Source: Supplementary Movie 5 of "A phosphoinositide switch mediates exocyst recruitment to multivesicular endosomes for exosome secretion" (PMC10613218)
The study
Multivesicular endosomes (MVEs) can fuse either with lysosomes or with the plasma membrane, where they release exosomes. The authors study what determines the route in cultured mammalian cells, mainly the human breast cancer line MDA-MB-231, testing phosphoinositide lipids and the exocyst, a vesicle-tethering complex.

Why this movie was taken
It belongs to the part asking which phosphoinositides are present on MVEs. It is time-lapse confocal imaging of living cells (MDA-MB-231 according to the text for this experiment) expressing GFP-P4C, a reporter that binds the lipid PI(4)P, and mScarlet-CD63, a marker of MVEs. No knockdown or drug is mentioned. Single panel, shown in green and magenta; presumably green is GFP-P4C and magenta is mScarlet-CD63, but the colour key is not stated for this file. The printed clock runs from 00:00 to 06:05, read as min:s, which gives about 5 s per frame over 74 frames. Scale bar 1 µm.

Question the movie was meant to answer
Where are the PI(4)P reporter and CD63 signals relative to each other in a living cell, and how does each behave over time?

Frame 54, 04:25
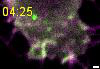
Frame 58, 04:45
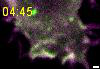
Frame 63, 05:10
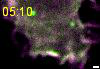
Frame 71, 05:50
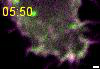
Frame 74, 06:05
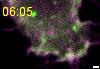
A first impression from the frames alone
CD63 and the PI(4)P reporter vanish together within one 5 s interval, with no earlier PI(4)P loss. Seen: a compact body about 1 µm across, bright for both markers at 05:30, is gone at the next sample and has not clearly returned by 06:05. The P4C body and the protrusions stay sharp. Inference: if this is fusion, the MVE was still PI(4)P-positive at or just before fusion, so PI(4)P need not be removed first. PI(4)P could then be a marker of the secretory route rather than an intermediate. Departure from the focal plane is the main alternative, because a deeper CD63 compartment also vanished in one step at 02:15-02:20. Continuity with the earlier MVE through the folds at 04:20-05:00 is also not certain.

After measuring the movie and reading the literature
Two-marker spot shrinks, then vanishes at cell edge
In one event in one cell, a bright spot carrying both an endosome marker and a lipid reporter shrinks in both colours together for about 15 seconds at the cell edge and then disappears, but the movie cannot show whether it fused with the cell surface, flattened out or left the focal plane.

Two limits come first. This is one event in one cell, and the decisive test, whether the body fused with the plasma membrane, cannot be run: there is no pH-sensitive CD63 and no z-stack.

What is seen: an arrowed body carrying CD63 and the PI(4)P reporter is bright at 05:30 and absent from 05:35 to 06:05. Other structures persist, so bleaching and splicing do not explain it. The original timing needs correction. Between 05:10-05:15 and 05:30 about 60% of the integrated signal in each channel had already gone, and the area fell from 39 to 16 pixels while the peak stayed high. The final step removed the rest.

No reporter-first loss was found. The green-to-magenta ratio shows no trend over the last ten frames. Artificially removing 20% of the green over the last three frames would have stood out; a smaller loss, or one within the last 5-10 s, might not. A cruder box measure is much less sensitive, and compression mixes fine colour detail. The ratio was also higher before the folded phase, which is either an earlier relative loss of green or a change of object. In Movie 4, one Exo70/CD63 spot loses Exo70 in a single step while CD63 stays, so selective loss is visible in principle.

The cause is inferred. The bright material passes through a ring, then a bar along the margin that slides and shortens. The bar's colour matches the later margin, but the ring's is closer to the earlier compact body, so this test is mixed. A second double-positive body vanishes in one step at 00:10-00:15 after moving inward, so abrupt loss is not proof of fusion. The authors' successive arrows treat the object as one MVE. Green, but not CD63, rises about 2 s.d. at the protrusion base as the body goes, one of six boxes tested; CD63 leaves no residue, unlike verified fusions in HeLa cells. I put flattening or exit from the plane at 55%, fusion at 33%.

The paper reports only that P4C-positive MVEs reach the plasma membrane; Figs 4 and 6 and Supplementary Figs 6 and 7 add no P4C time course. Nearest work elsewhere argues that PI(4)P is removed before docking or tethering in insulin granules and yeast. What is left is small: in one event, both labels fall in proportion before disappearance.

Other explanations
1. MVE-plasma membrane fusion with PI(4)P still present (about 33%). For: author arrows end on the last visible frame; P4C-positive MVEs are reported to reach the plasma membrane; green at the protrusion-base box rises 88.6 to 94.4 at frame 68 (+5.9, about 2 s.d. of frame-to-frame steps), which could be released reporter or lipid. Against: CD63 in that box does not rise (-1.1), the green rise is 1 of 6 tests and falls to 90.9 next frame; left and right boxes show no step. mScarlet-CD63 leaves no residue, while CD63-pHluorin fusion signals averaged 106.6 s (PMC5839777). That is a different geometry and reporter, so weak evidence.
2. Intact MVE moves away sideways (about 8%). No new bright body is seen in frame 68.
3. Bleaching, splice or codec (about 2%): other bodies and frames are continuous.
4. PI(4)P removed first (about 2% as a sustained 20%+ loss over frames 65-67; untestable within the final 5 s).

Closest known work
Nearest, opened: PMC10613218, the same movie; reports P4C-positive MVEs reaching the plasma membrane. Left as new: only that both labels fall in proportion before this one disappearance.
PMC6829663, opened: Sac2, a PI(4)P phosphatase, is needed for insulin granule docking, and PI(4)P dephosphorylation increased secretion. Same question, different organelle; standard sensors did not detect granule PI(4)P.
PMC11576722, opened: yeast review; vesicle PI4P dissipates only near the plasma membrane and its removal favours exocyst assembly. Not MVEs.
PMC5839777, opened: CD63-pHluorin MVB fusion, mean 106.6 s; no PI(4)P.
PMC6277416, abstract only: exocyst dynamics at tethering and fusion.
No other direct match in searches.

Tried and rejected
Splice or duplication: none. A check's peak in frame 67 was the arrow (x50,y62); redone in checks. Global defocus: Laplacian contrast falls at frame 68, but includes body and arrow; interior high-frequency contrast unchanged. Left-edge slope drifts down slowly over frames 61-71, so slight defocus or shape change is not ruled out. My first report said no neighbouring margin gained a step; that was too strong: base-box green rises about 2 s.d.. It also put sensitivity at 15-20%; injection supports about 20% sustained, and the box measure is weaker. Fold colour test is mixed: bar matches margin, ring does not.

